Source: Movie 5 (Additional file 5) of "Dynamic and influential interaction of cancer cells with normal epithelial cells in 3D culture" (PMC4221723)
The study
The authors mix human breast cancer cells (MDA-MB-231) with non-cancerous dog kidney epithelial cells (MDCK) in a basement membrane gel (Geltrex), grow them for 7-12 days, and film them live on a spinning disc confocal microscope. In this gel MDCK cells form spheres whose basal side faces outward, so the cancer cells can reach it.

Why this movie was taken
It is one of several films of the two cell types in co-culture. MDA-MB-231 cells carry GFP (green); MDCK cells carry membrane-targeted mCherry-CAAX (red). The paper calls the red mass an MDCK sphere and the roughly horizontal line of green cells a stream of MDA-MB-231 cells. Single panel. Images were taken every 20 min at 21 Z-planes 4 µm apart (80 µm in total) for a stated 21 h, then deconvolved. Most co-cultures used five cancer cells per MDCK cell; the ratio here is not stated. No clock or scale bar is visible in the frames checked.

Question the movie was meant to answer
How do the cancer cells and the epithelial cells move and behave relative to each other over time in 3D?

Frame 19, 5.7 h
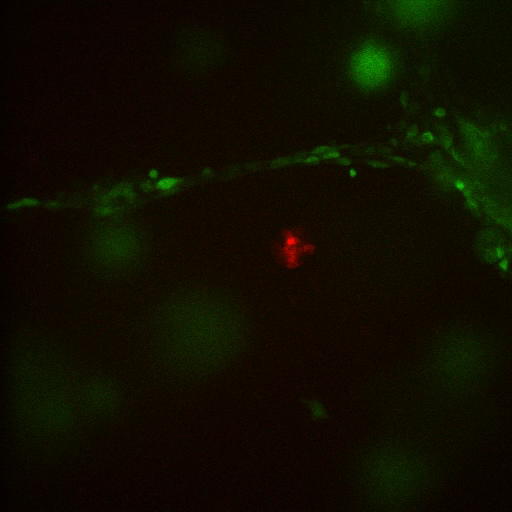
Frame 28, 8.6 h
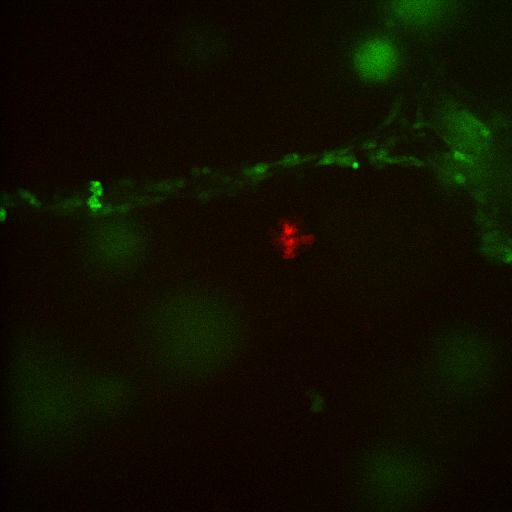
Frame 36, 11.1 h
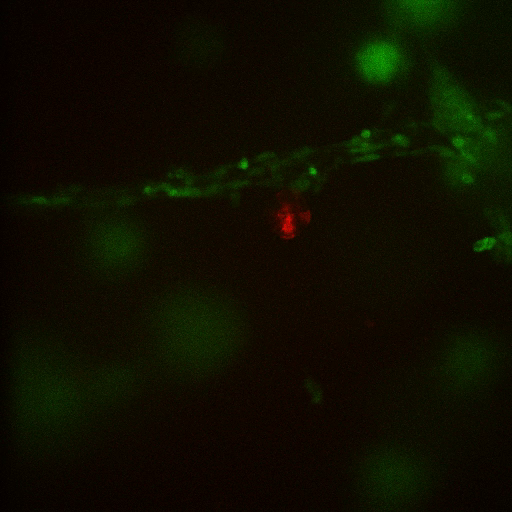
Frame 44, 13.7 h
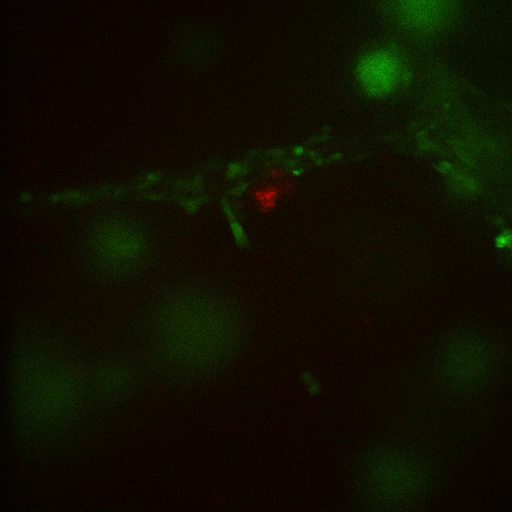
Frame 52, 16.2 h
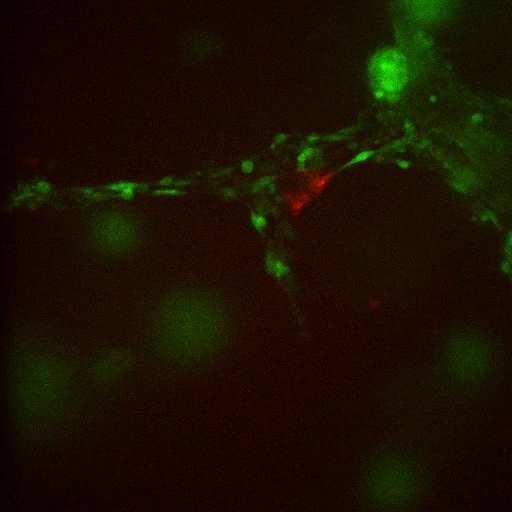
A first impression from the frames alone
The sphere, the stream bulge and a cluster across the stream converge at about the same time, as if the gel contracted locally. Seen: from about 9.5 h stream cells and the small unspread body shift toward the sphere while the sphere moves toward them, fastest at 10.2-11.1 h and again near 12.4-13.0 h. By eye, the bright cluster across the stream drifts slightly away from the stream until about 10 h, then turns toward it. Several other hazy clusters barely shift. Inference: if the stream only reeled the sphere in, material between them should move toward the stream. Opposed movements fit a contraction centred between them, with sphere and cancer cells both pulling, or the bulge advancing actively. The stepwise motion resembles loading and slipping. Established: cells in 3D matrix can transmit traction over many cell diameters. Confidence is moderate that the convergence is real and low on its cause.

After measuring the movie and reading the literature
Cancer cells reach out, then sphere is drawn in
In one film, a small ball of normal kidney cells creeps toward a band of breast cancer cells for about four hours and then moves in much faster as cancer cells bulge out and reach it; a cancer-cell cluster across the band also turns toward it, but whether pulling causes any of this was not tested.

What is missing comes first. There are no beads, Z-stack, force data or inhibitor, and the central event is one sphere in one film, so the cause is inferred.

The convergence itself is real. For about seven hours the small MDCK sphere stays put. From frame 21 it moves 15 px toward the stream in twelve frames while the stream's near edge thickens toward it, and the projected gap falls from 55 to 28 px with no visible bridge. This slow phase is not clearly specific: three of six hazy clusters moved 5-7 px the same way, as did the bright cluster (9 px) and a lower cell (11 px).

At frame 33, 10:40 on the paper's clock, a bulge of round stream cells extends. The sphere's speed rises from about 1.1 to 4 px per frame and the gap reaches zero by frame 36. All six hazy clusters stay within 4 px in this phase, so it is not drift, and the new position survives the later refocus. The bulge edge then retreats from y 197 to 177 with the sphere following. The unspread body goes out with the bulge and comes back until frame 38, by eye and with uncertain identity. This order favours reach, hold and reel over a contraction centred between the two. Against it, the acceleration began with 15 to 7 px of projected gap still open.

The bright cluster does turn, at frames 31-32, and moves about 15 px toward the stream as a whole object. A link to the sphere is weak: the cluster moved 11 px early on while the sphere was still, and other objects correlate as strongly with the sphere at other lags. The upper-right hub is the likelier driver.

One of four opened films repeats mutual approach. In Movie 4 the sphere moves about 30 px toward a cancer cluster, which reverses and moves about 41 px back. But both began before visible contact, and two nearby clusters moved the other way. Movies 6, 10 and 11 cannot test it.

The paper reports the attraction, its 10:40 start and its mutual sense (Fig 2E). It calls the sphere static for nine hours; the track shows it moving from about 6:40-7:00. Cable contraction that pulls aggregates together in Matrigel is known (PMC4366230), as is long-range gel pulling by these cells (PMC13768457). What is left is a measured, unexplained slow phase before contact, in one film.

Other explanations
Local gel contraction centred between sphere and stream (first reader): about 0.20 as the main cause of the fast phase, and open for the slow phase. For: approach before contact, acceleration before projected contact, and the cluster turn within 2 frames of it. Against: after frame 34 the bulge edge (and, to frame 38, the unspread body) moves toward the stream, close to the stated refuter, though neither is a passive bead; before contact the cluster moved the same way as the sphere, not opposite; haze C did not move, though its depth is unknown; in Movie 4 two nearby clusters moved the opposite way.

Chemoattraction or active migration by either cell type: about 0.15 for the fast phase, not separable for the slow phase. PMC4607978 models such attraction. The small lower GFP cell also moves up, but extends a protrusion and becomes two bodies.

Stage drift, focus or splice: about 0.05 for the fast phase (6 of 6 hazes under 4 px). For the slow phase, shared regional movement is a live rival, since 3 of 6 hazes moved 5-7 px the same way; it does not explain the stream edge moving the other way.

For the cluster's turn: coupling to the cell hub at upper right about 0.55, coupling to the sphere event about 0.25, unrelated wandering about 0.20. The cluster and the haze above it moved about 10-12 px while the sphere was static; that haze is cut by the frame edge and then returned only gradually, without the cluster's sharp turn. The right mass tracked poorly (0.6-0.9).

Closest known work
Nearest: PMC4366230 (opened): in 3D Matrigel, probe and facilitator cells extend between tumour aggregates, form a cable and contract, pulling the smaller aggregate toward the larger. Same: reach, contact, pull. Differs: aggregates of one tumorigenic line, not a normal epithelial sphere.
PMC13768457 (opened; 2026): MDA-MB-231 spheroids pull matrix landmarks inward, detectable beyond 500 µm, with timing tied to protrusions. Differs: no epithelial target, other matrix.
PMC4607978 (opened): tumour clusters in basement-membrane gel move toward each other, explained by chemotaxis; matrix deformation not considered.
PMC6590889 (opened): fibroblasts act as scaffolds that speed MDA-MB-231 coalescence in Matrigel.
PMC7192581 (not opened; title and abstract opening only): collective contractility of tumour spheroids in collagen.
Left as new: in one film, measured two-speed capture of a normal sphere, with movement starting about four hours before visible contact.

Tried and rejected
Stage drift as the cause of the fast phase: rejected; not fully excluded for the slow phase. Lower GFP cell as a passive gel marker: rejected. Automatic tracking of the unspread body: failed, replaced by reading zoomed frames. Tracking of the right mass: low correlation; the first left-haze track was caught by stream cells. First top-haze window overlapped the bright cluster and was redone. The isophote version failed in later frames. Sphere-cluster velocity correlation as proof of coupling: dropped, because one series is autocorrelated and other objects correlate as strongly at other lags. Passive neighbours in Movie 4: they do not converge on the cluster.

